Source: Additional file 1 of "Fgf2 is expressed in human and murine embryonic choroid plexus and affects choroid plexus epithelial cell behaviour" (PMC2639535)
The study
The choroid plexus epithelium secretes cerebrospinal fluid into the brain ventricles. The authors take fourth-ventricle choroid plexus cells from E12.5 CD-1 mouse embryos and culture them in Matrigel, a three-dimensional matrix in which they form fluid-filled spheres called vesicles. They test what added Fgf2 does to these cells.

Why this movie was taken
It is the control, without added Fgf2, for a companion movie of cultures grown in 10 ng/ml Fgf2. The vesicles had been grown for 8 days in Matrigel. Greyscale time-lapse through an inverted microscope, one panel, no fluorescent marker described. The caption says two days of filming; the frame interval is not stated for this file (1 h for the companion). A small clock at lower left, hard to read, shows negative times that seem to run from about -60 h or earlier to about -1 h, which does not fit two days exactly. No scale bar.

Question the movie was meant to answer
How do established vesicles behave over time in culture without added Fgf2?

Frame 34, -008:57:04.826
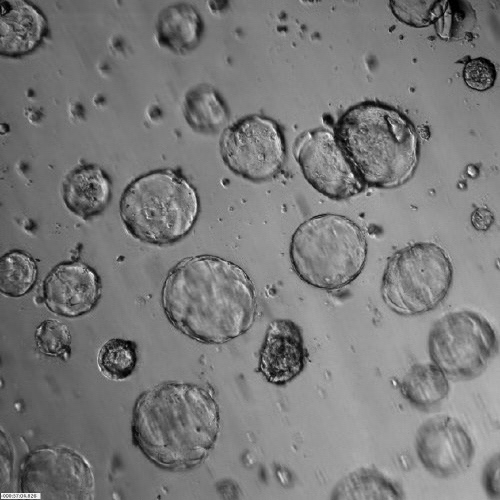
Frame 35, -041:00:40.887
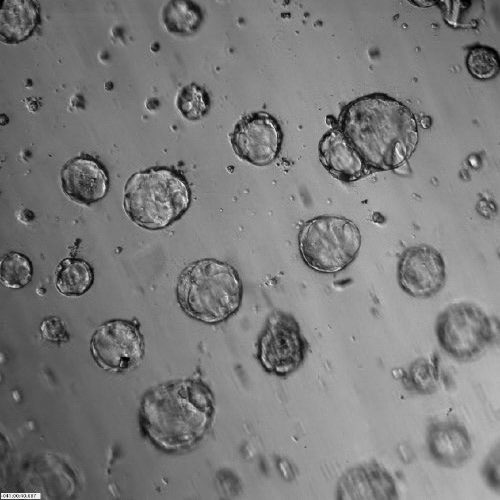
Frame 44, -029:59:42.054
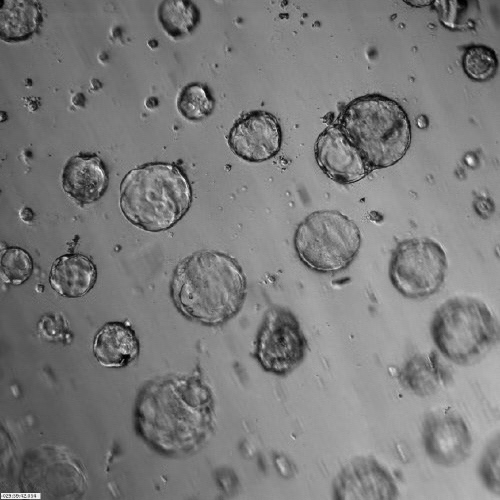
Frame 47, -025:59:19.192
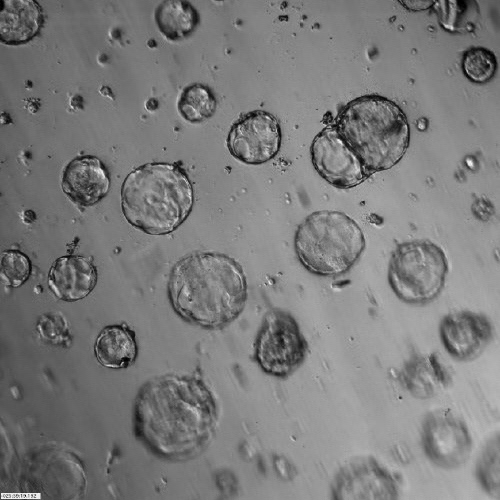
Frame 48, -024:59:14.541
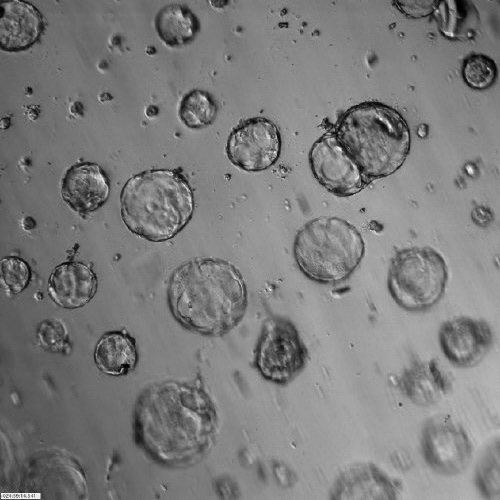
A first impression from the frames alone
A rigid fragment that starts outside the doublet later lies within the larger vesicle's outline, possibly internalised across the epithelium. Seen: in frame 2 the triangular fragment lies just outside the larger partner. Through about frames 9-20 and again in frames 35-42 it straddles the same side of the wall. From frame 44 the triangle at that edge is gone, and a sharp bright or dark wedge lies within the outline, toward the opposite side. It stays within the outline to the end, at both focal depths (21-34 and 44-67). The vesicle stays inflated, apart from the slight shrinkage noted over frames 35-44. Inference: the growing epithelium may have spread around or been pierced by the fragment, let it into the lumen and sealed behind it. That would be a natural puncture-and-repair or engulfment event. My notes treated the fragment as uninformative, which overlooked this. The alternative is that it slid over the outer surface, above or below the vesicle in projection.

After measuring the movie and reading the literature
A shard enters a brain-fluid vesicle's outline
In one event, a stiff splinter lying in the gel beside a fluid-filled ball of choroid plexus cells moved slowly across the ball's edge in projection, then within one hour lay wholly inside its outline and began swinging from hour to hour while the ball stayed inflated; no depth test was possible, so it may be in the fluid or on the ball's upper or lower surface.

This is one event, and the deciding test is missing: nothing in the movie fixes the depth of the splinter. Two focus planes were compared and did not place it inside or outside the vesicle.

Choroid plexus vesicles in Matrigel share the gel with angular debris (Fig. 5A of the paper). One triangular splinter lies against the larger of a touching pair. The file joins two focus series out of time order: frames 21-34 repeat the last 17 hours of frames 35-67. Frames 35-48 are one continuous series.

Seen. Early on the wall is notched and folded round the splinter's tip, so they touch. As the vesicle refills in frames 6-20 its edge spreads over the tip, and the splinter's base moves in by 5.5-6 px relative to the gel. Over frames 35-43 it moves in further, by 5.5 to 12 px depending on the method, while the wall withdraws by 2-3 px and gel particles stay still. In frame 43 a small corner remains outside. One hour later the piece lies within the outline and has begun to turn: 0 of 25 steps of 20 degrees or more before, 12 of 23 after. In 11 pairs of frames at matching times in the two focus series the angles agree within 17 degrees, so the turning is not image noise.

The vesicle does not shrink at that step: 66.9 px before, 67.5 after, about 81 px a day later. The same measurement detects earlier shrinkages. No leak-and-repair is therefore shown, though a leak shorter than an hour is possible.

Inferred. Sudden freedom to turn suggests a fluid space, most simply the lumen. In the companion movie one shard at a vesicle rim made 0 of 57 large turns and did not enter. Yet this splinter stays in one region, seems held at one end, and is off the equator. I put the lumen at about 55%, the outer surface at 25%, and a pouch or cleft at 12%. What drew it in, whether the wall was pierced or wrapped, and what turns it are untested.

The parts of the paper read, including the Results on vesicles, mention only pulsation for these movies. The nearest paper opened is on toad bladders engulfing seeds and other objects from the body cavity. What would be new is the same act by a small cultured vesicle, watched as it happens; ten searches showed no such report. A focus stack with a membrane label and a dextran test on vesicles beside glass splinters would decide it.

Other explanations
1. Carried over the outer surface, above or below the vesicle, by moving epithelium (about 25%). For: crisp in plane A where the wall outline is thick and dark, so it is off the equator and overlap in projection does not prove entry; it stays near one place; dark debris in movie 2 shifts along a vesicle rim. Against: large turns in both directions; gel beside it still.
2. In a pouch of folded-in epithelium or a fluid cleft between sheet and gel, outside the lumen proper (about 12%). For: folds round the tip, apparent tether. Against: range of turning.
3. Two different objects (about 4%). Against: outside part shrinks as inside part grows over 35-43; later face-on shape is a triangle of similar length, about 30-36 px by eye.
4. Drift, splice or focus artefact (about 1%). Against: 43 and 44 are consecutive hours at one focus, landmarks still, angles repeat in 11 of 11 pairs within 17 degrees.
5. Puncture with leak, then repair, at entry (about 3%). Against: 66.9 to 67.5 px across the step; a leak shorter than the 1 h interval is not excluded.

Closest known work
PMC4533966 (opened, passages): nearest. Cane toads take foreign objects from the body cavity into the urinary bladder; seeds were partly engulfed by the bladder and others free in it. Same: a hollow epithelial organ takes a sharp object from its outer side. Left as new, if lumen entry is confirmed: the same in a small cultured epithelial vesicle in gel, filmed hourly, without size loss at the step.
PMC4325912 (opened, passages): choroid plexus cilia arise at about E11 in mouse; motility is transient and perinatal, peaking at birth. A possible, untested source of the turning.
PMC11025115 and PMC10214445 (not opened; search abstracts): lipid vesicles wrap rod or dumbbell particles; single membranes at colloid scale.
PMC8161322 (not opened): nanoparticles pass from serosal side to lumen of gut organoids; different size and route.
PMC8664257 (not opened): inflation-deflation of Hydra spheroids; only pulsation is alike.
Ten searches of open titles and abstracts showed no cultured epithelial vesicle taking in a shard.

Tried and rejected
Drift or gel flow: rejected, landmarks still to about 1 px over 37-46. Wall growth alone: covers much of the overlap in frames 6-20, but not 37-44, when the wall retreats. Size dip at entry: none; the same outline fit detects the falls at 4-6 and 36-37.
Results that went against or did not help: focus planes inconclusive. My by-eye inward shift for frames 3-20 (9 px) was too large: template matching gives 5.5-6 px, and summed whole-pixel steps only about 1 px, which rounding explains at least in part. Base-corner matching failed for 38-43. Pair 23/56 differs by 15 degrees and has a different fitted centre. Angles of small round landmarks are unreliable as a rotation control. The black shard on the lower-left vesicle merges with the rim and its angle could not be measured; a template try missed it.

